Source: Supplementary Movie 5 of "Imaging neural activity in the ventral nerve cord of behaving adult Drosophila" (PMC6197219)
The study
The authors open the dorsal thorax of living adult Drosophila and use 2-photon microscopy to record neural activity in the ventral nerve cord (VNC, comparable to the spinal cord) while the tethered fly moves its legs on a spherical treadmill.

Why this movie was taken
Tissue can move and deform during behaviour, so each frame is computationally aligned to one reference image. Columns: three flies, each a single horizontal VNC section. Cyan is GCaMP6s (calcium indicator, brighter when calcium rises); red is tdTomato (activity-independent anatomical marker, used to compute the alignment). Both are expressed throughout the nervous system. Top row: raw images. Middle: spatially downsampled field of arrows, the transformation used for alignment. Bottom: registered images. Smoothness (λ) and feature-matching (γ) settings: Fly 1, 500 and 0; Fly 2, 1000 and 4; Fly 3, 300 and 4. Flies 1 and 2 are 512 x 512 pixels, Fly 3 256 x 256. No clock or scale bar is shown.

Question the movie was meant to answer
How does the tissue in each fly move or change shape over time, what transformation is computed, and how do raw and registered images compare?

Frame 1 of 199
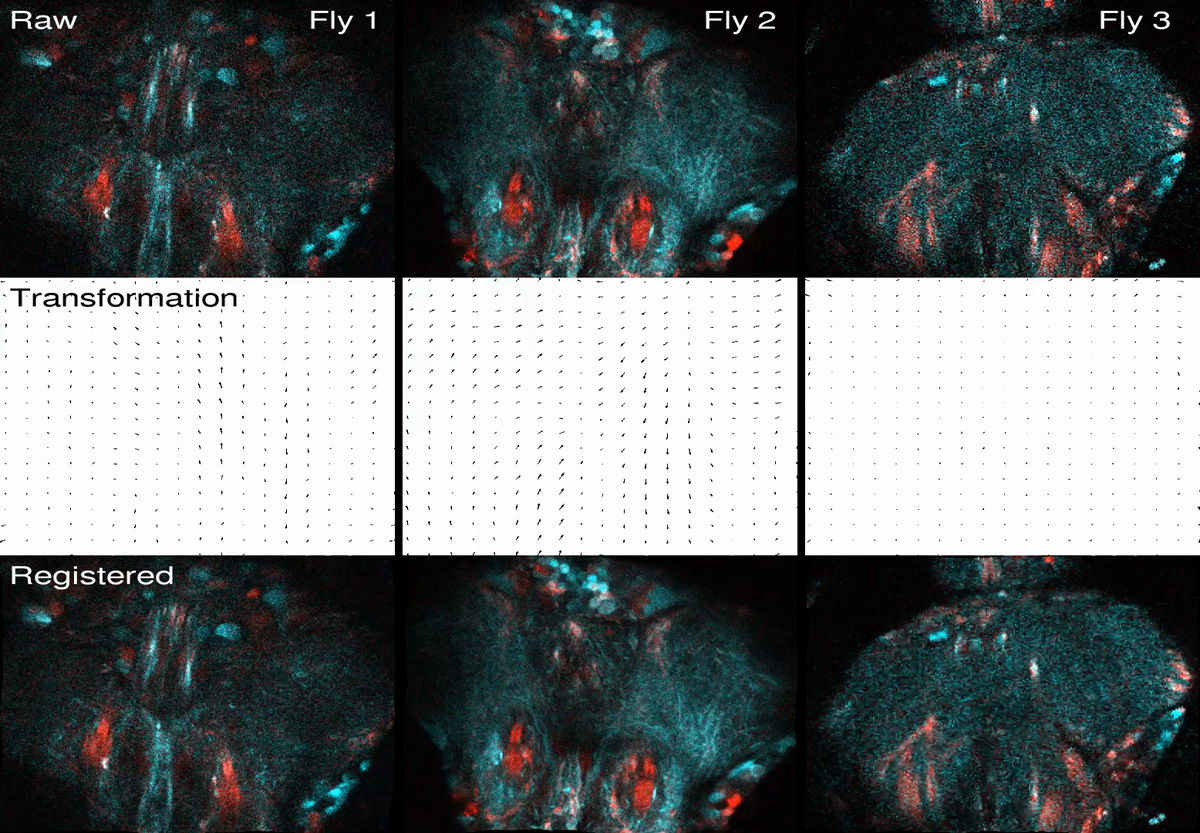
The ventral nerve cord of each fly is a soft, living motor centre. Its neuropil, where axons and dendrites synapse, receives leg sensory input and descending brain commands and drives the motor neurons that move the legs. As in other insects, the cell bodies lie in an outer rind: here rounded somata, some strong in GCaMP6s and others in tdTomato, cluster at the anterior and lateral edges. Fine fibres fill the neuropil, and paired tdTomato-rich bundles, probably axon tracts, flank the midline. GCaMP6s reports calcium, and so indirectly activity, but its brightness also varies with expression, so one frame cannot tell which cells are firing.

The cord is held in a moving body, so leg movements, muscle contraction or gut movement could push and bend it. The experiment asks how much it moves and whether a deformation field can return each neuron to its reference position.

For now all three cords sit close to their references, and raw and registered anatomy nearly match. Fly 3 needs almost no correction. Flies 1 and 2 need small arrows whose direction changes across the tissue, suggesting slight local distortion rather than a uniform shift, although sparse signal could add some error to the estimate.

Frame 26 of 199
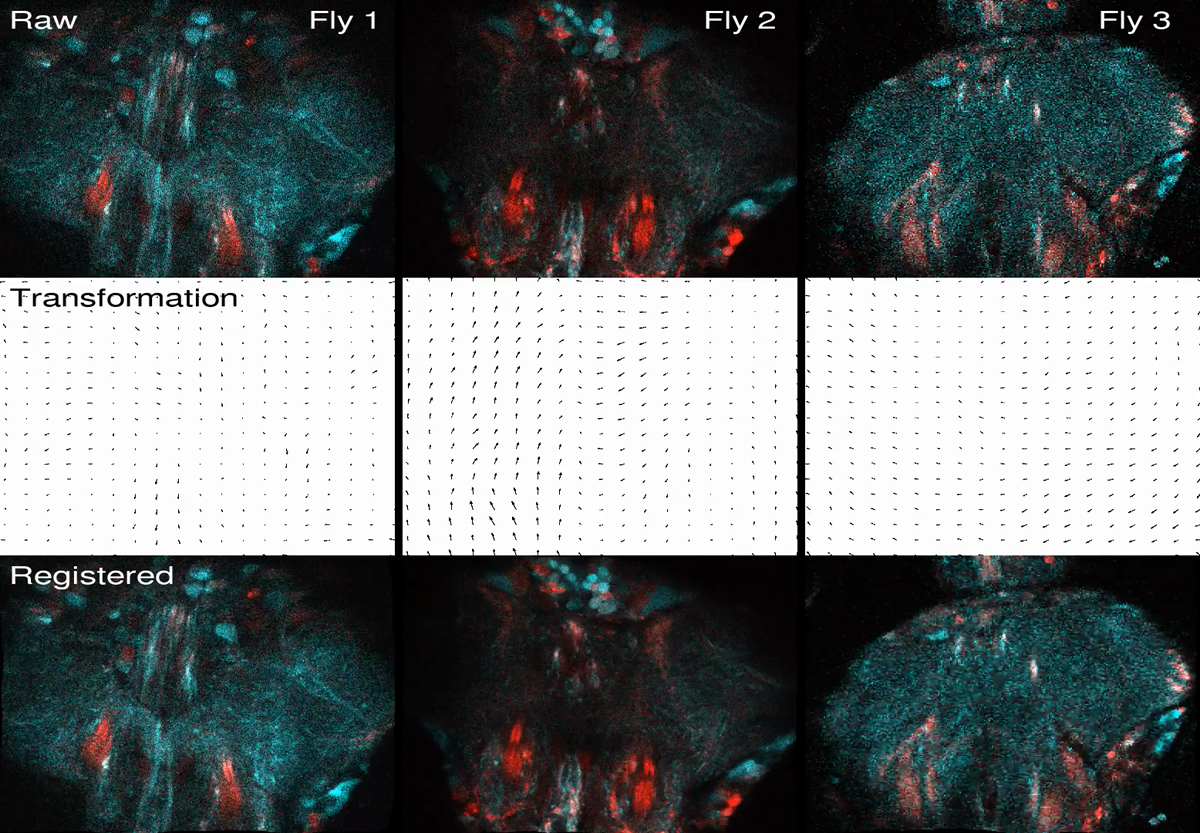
Neurons in Fly 1 and Fly 2 end this stretch with opposite calcium trends. In Fly 1, GCaMP6s rises across the neuropil on both sides, picking out branching lateral fibres, fades, then starts to rise again. In Fly 2 it dips, recovers, then falls by more than half, leaving faint fibres around still-strong tdTomato tracts. Because tdTomato holds up and the changes persist after registration, in-plane motion cannot explain them. Population activity probably rose in Fly 1 and subsided in Fly 2. A faint longitudinal tdTomato fibre beside Fly 2's midline enters the plane during the fall, so depth shifts slightly. Once it has gone, however, the tdTomato pattern is steady while GCaMP6s keeps sinking on both sides, as expected from calcium clearance and slow GCaMP6s decay.

Fly 2's cord also deforms most. The strongest correction moves from one side to the other and back, with differing directions, so the tissue seems to bend or shear locally rather than slide as a block. Fly 1 is nearly still apart from two one-frame bends, each just before or at the start of a calcium rise, so a small leg or body movement may accompany recruitment. Fly 3 develops only a weak, broad shift and brief, faint brightening.

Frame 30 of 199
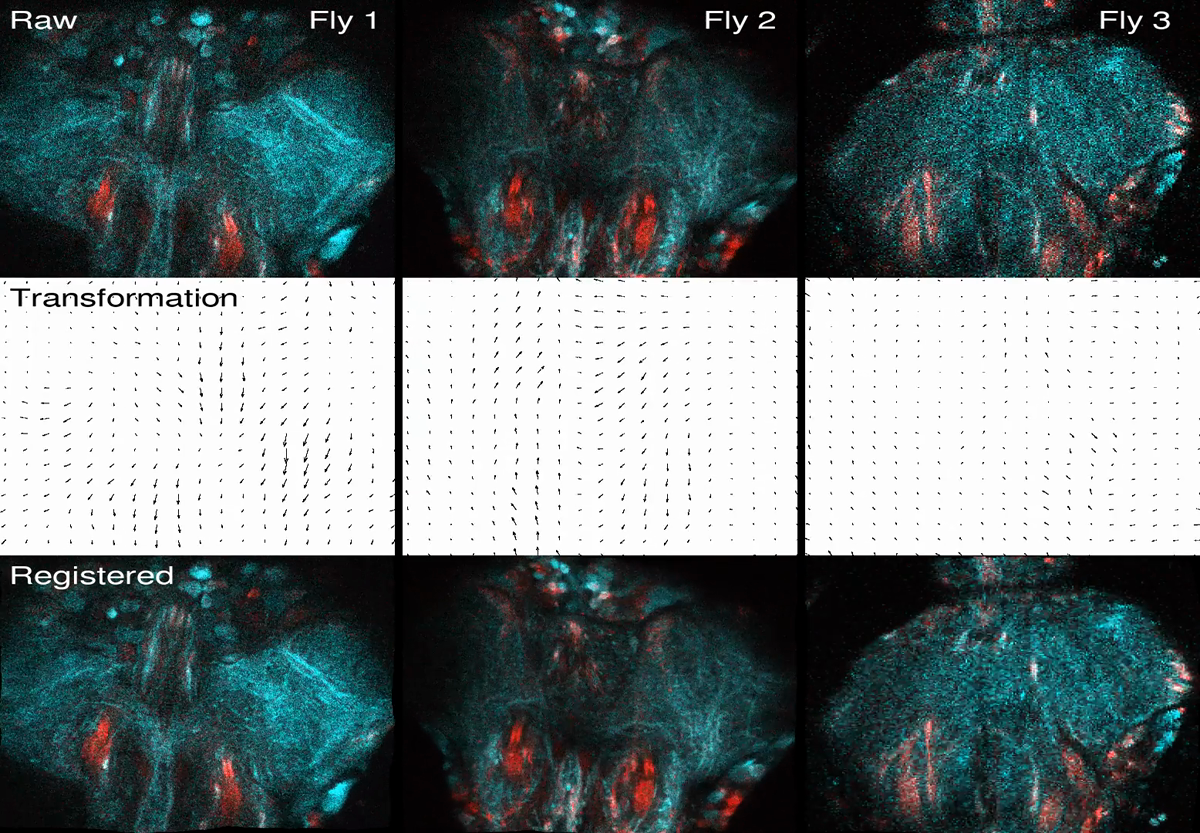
Fly 1's cord enters a stronger active state, and now the tissue moves with it for several frames. GCaMP6s climbs in the neuropil on both sides, but far more on one, where a straight oblique bundle and its branching neighbours stand out. The tdTomato tracts do not brighten, and the asymmetry survives registration, so calcium probably rose in many neurites, perhaps motor circuits and leg sensory afferents during a movement. Local correction arrows appear as the rise steepens and vary between frames; leg or body movement could drive both.

Fly 2's neuropil regains its GCaMP6s, doubling on both sides over four frames while the cord keeps bending unevenly. The tdTomato pattern barely changes and the lateral somata alter their profile only briefly, so renewed activity explains this recovery better than a new depth.

Fly 3 brightens abruptly at the end, more on one side, as a small bend appears there. The one-sided rise fits recruitment, but an anterior soma disappears in the same frame and tract profiles change, so the plane shifted too.

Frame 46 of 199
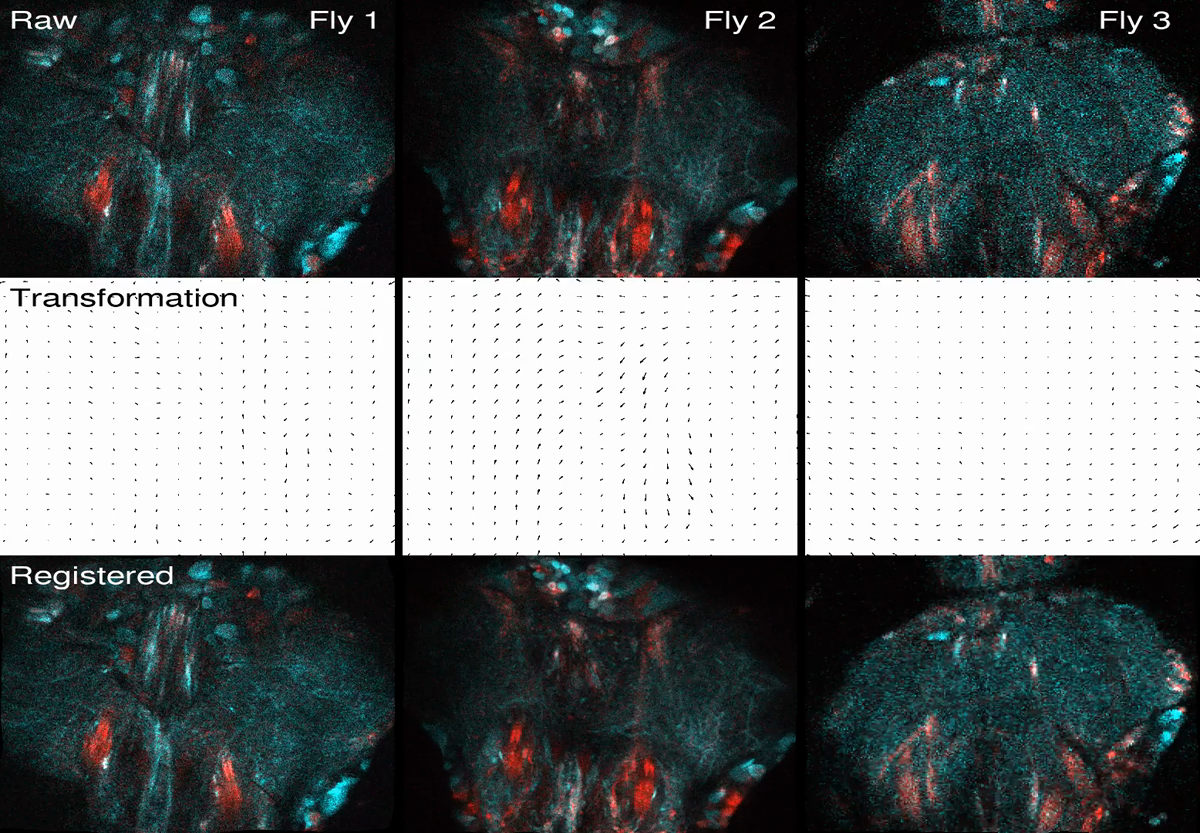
Fly 1's motor circuits quiet, become active again and then settle, suggesting repeated bouts rather than one sustained state. GCaMP6s fades across the neuropil, rebounds still more strongly on the same favoured side, then falls until the oblique bundle barely stands out, while the tdTomato tracts persist. The deformation largely follows: it relaxes, returns in nearly its earlier pattern with the rebound, changes direction while calcium is still high, then almost vanishes. A repeated leg movement could drive both, with GCaMP6s outlasting the mechanical push because it decays slowly. A lateral soma fills to a bright oval during the rebound and fades after the cord is still, so its change of outline mostly reports its own calcium.

Fly 2's cord bends on one side, then the other, while its neuropil GCaMP6s stays high. A longitudinal tdTomato fibre beside the midline flashes in and out and a lateral soma brightens for a frame, so depth jumps repeatedly during this active spell. GCaMP6s then drops as the cord relaxes into a steady plane, as if the bout ends.

In Fly 3, the anterior soma reappears while the brightening fades over several frames. Two further pulses follow with the soma in view and almost no correction, the second starting on one side, so brief real activity is likely.

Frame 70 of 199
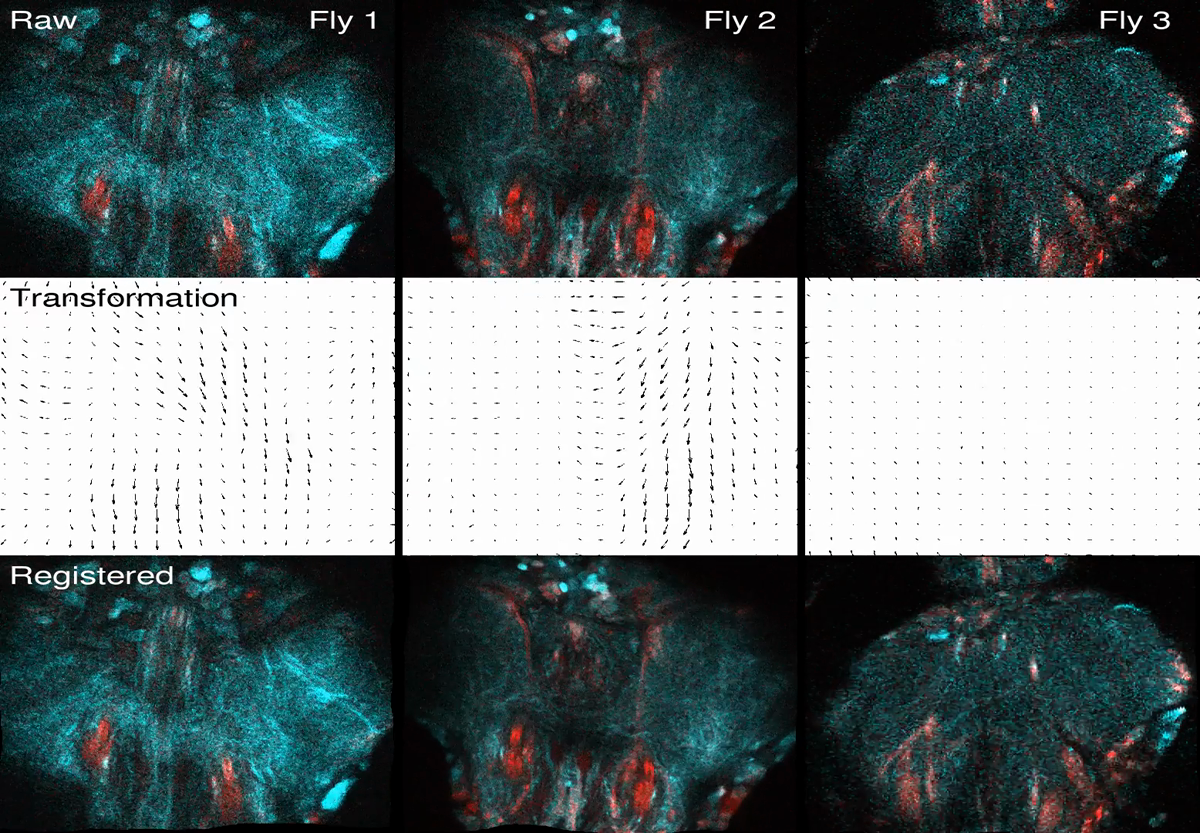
Fly 1's motor circuits are recruited again after a lull. Two modest GCaMP6s rises come and go, the second opened by a one-frame bend. Later, calcium climbs in the favoured lateral neuropil while the cord is nearly at rest, then surges on both sides, strongest around the oblique bundle, as uneven bending appears. The companion recording of this fly (Supplementary Movie 2) shows it still before this surge and moving its legs during it, so motor commands and sensory feedback are likely sources. The tdTomato tracts dim rather than brighten. Midline fibres blur at the peak, so the plane shifted slightly; the swollen lateral soma may mostly reflect its own calcium.

Fly 2's activity comes in short repeated bouts: neuropil GCaMP6s falls and recovers several times. The cord bends sharply, often on one side, and in single frames the longitudinal tdTomato fibre, at the strongest bends with its partner, appears while lateral somata dim. Registration cannot restore such depth jumps, but they cannot explain rises that persist after the fibres have gone.

Fly 3's neuropil pulses three times, each fading over a few frames. The middle pulse is one-sided and hides the anterior soma; the last comes with almost no correction. Brief activity with occasional depth motion is likely.

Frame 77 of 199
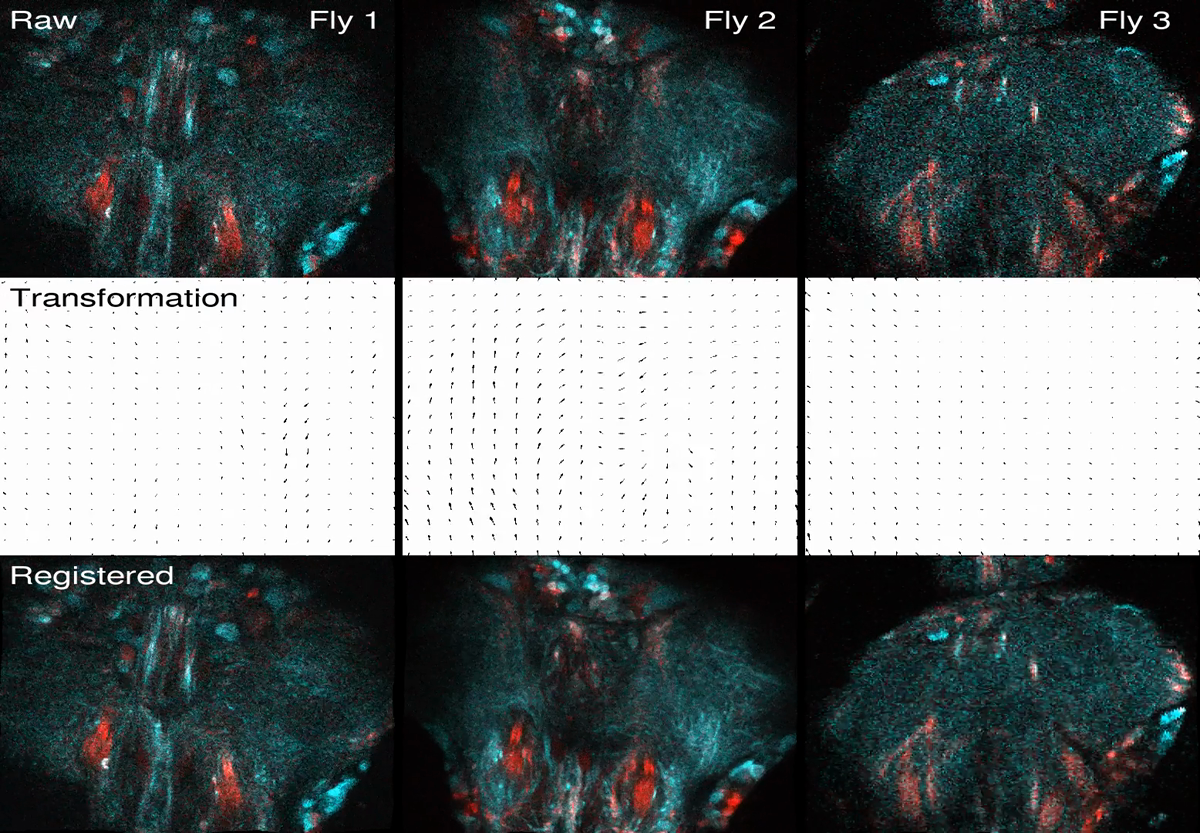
Fly 1's motor circuits wind down after the mechanical push on the cord has already ended. Most of the deformation collapses within one frame, and the midline fibres sharpen again, yet GCaMP6s stays high across both sides and in the oblique bundle. It then fades over several frames to a dim neuropil, while the tdTomato tracts persist. High signal in a cord back near its reference shape makes a real calcium rise likely. In the companion recording (Supplementary Movie 2) the legs soon stop and the fly stands still during the fade, whose time constant is about three seconds. The lag probably combines calcium clearance with slow GCaMP6s decay, so the fade need not track firing exactly.

Fly 2's cord keeps switching between bent shapes while its neuropil stays bright. Correction spreads to the opposite side, returns, then shifts across again. The longitudinal tdTomato fibre beside the midline fades, reappears with the return and fades again, so depth changes repeatably, perhaps from rhythmic leg or gut movement; in other preparations the gut is removed to steady the cord (PMC7752136).

Fly 3's cord barely moves, and its neuropil stays at baseline.

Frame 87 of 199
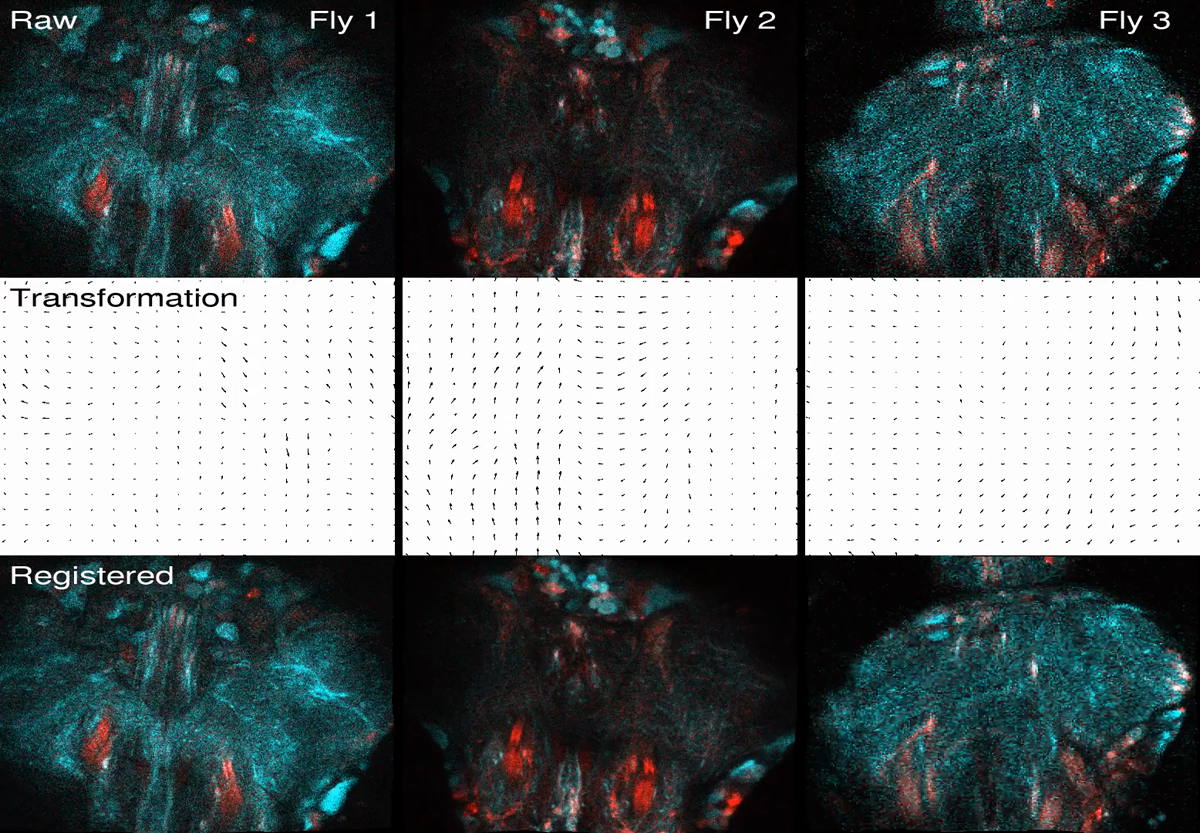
Fly 3's cord now shows its clearest sign of activation. GCaMP6s first rises gently on both sides and falls back, then jumps in the neuropil on one side before brightening on both, and a thin longitudinal fibre beside the midline lights up. The tdTomato tracts keep their shape and the anterior soma stays in view through the one-sided jump, so a calcium rise, perhaps from leg sensory or motor circuits, fits better than a depth shift. Correction arrows appear with the jump, suggesting movement at the same time. A neighbouring anterior soma brightens at each peak, either active itself or brought into the plane.

Fly 1's motor circuits fire in two closely spaced bouts. GCaMP6s surges on both sides and in the favoured oblique bundle, decays over several frames, then surges again. Local bending accompanies each surge, although its pattern differs. The companion recording (Supplementary Movie 2) shows brief stepping at each surge and stillness between.

Fly 2's cord bends sharply on both sides, a longitudinal tdTomato fibre flashes in and a GCaMP6s-rich lateral soma follows. It then relaxes into a steady one-sided distortion. From there the tdTomato pattern hardly changes while neuropil GCaMP6s falls smoothly on both sides, so activity, not depth, subsides.

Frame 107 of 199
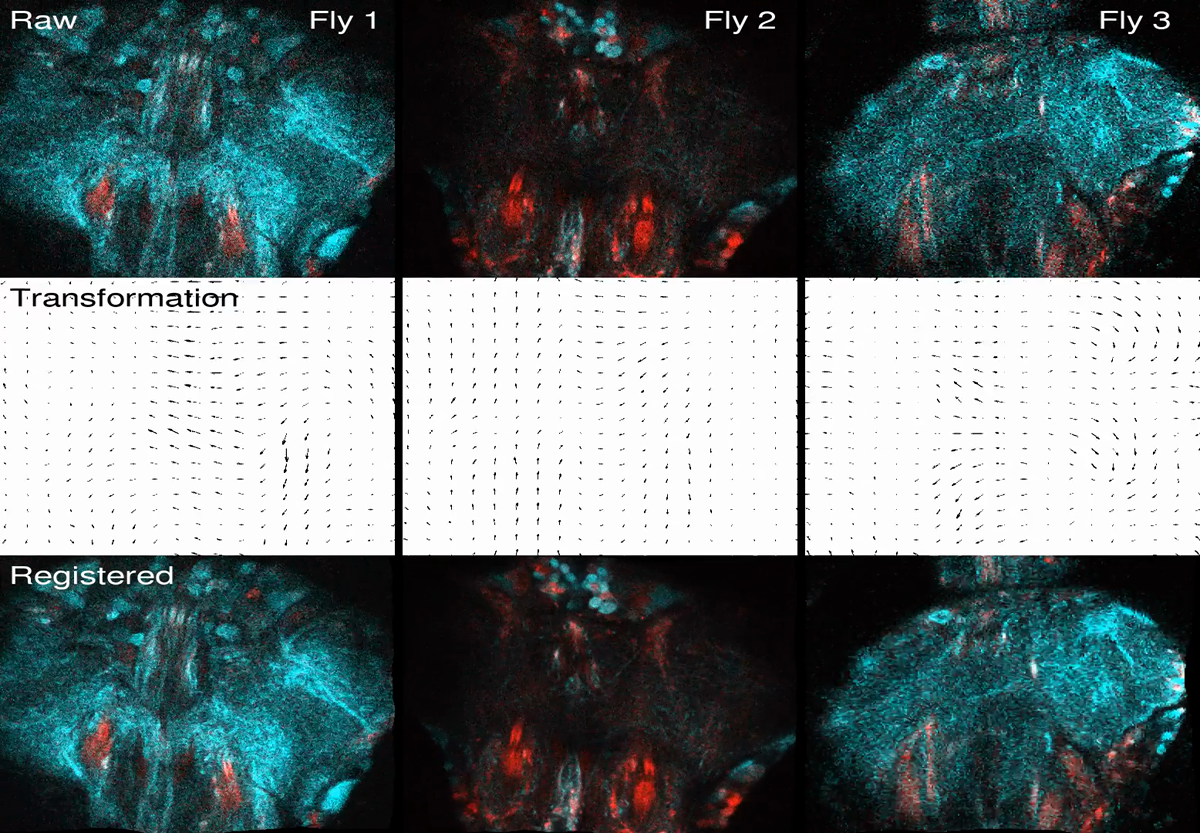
Fly 1's motor circuits keep cycling between bouts and lulls. The current bout lasts a few more frames, a second peaks and fades, and after a longer lull a third builds, strongest around the favoured oblique bundle, while tdTomato gains little. Bending is modest in the first two and becomes a broader sideways distortion in the third, so calcium does not simply scale with displacement. The companion recording (Supplementary Movie 2) shows turning or walking in each bout and still legs in the lulls.

Fly 3's activation is not one peak but a train: GCaMP6s rises and falls several times, first on the favoured side and then on both. A broad shift begins as one of these rises peaks and outlasts it; signal then drops almost to baseline before rebounding one-sidedly, where branching neurites stand out. An anterior soma changes profile in the brightest frames, so depth changed too.

Fly 2's neuropil fires one brief bout. GCaMP6s starts to rise before any new bending; a sharp one-sided bend then brings a longitudinal tdTomato fibre into view for a frame. GCaMP6s peaks after the fibre has mostly gone and decays over several frames in a steady plane, exposing fine lateral fibres. A short recruitment with a depth jump fits better than a depth shift alone.

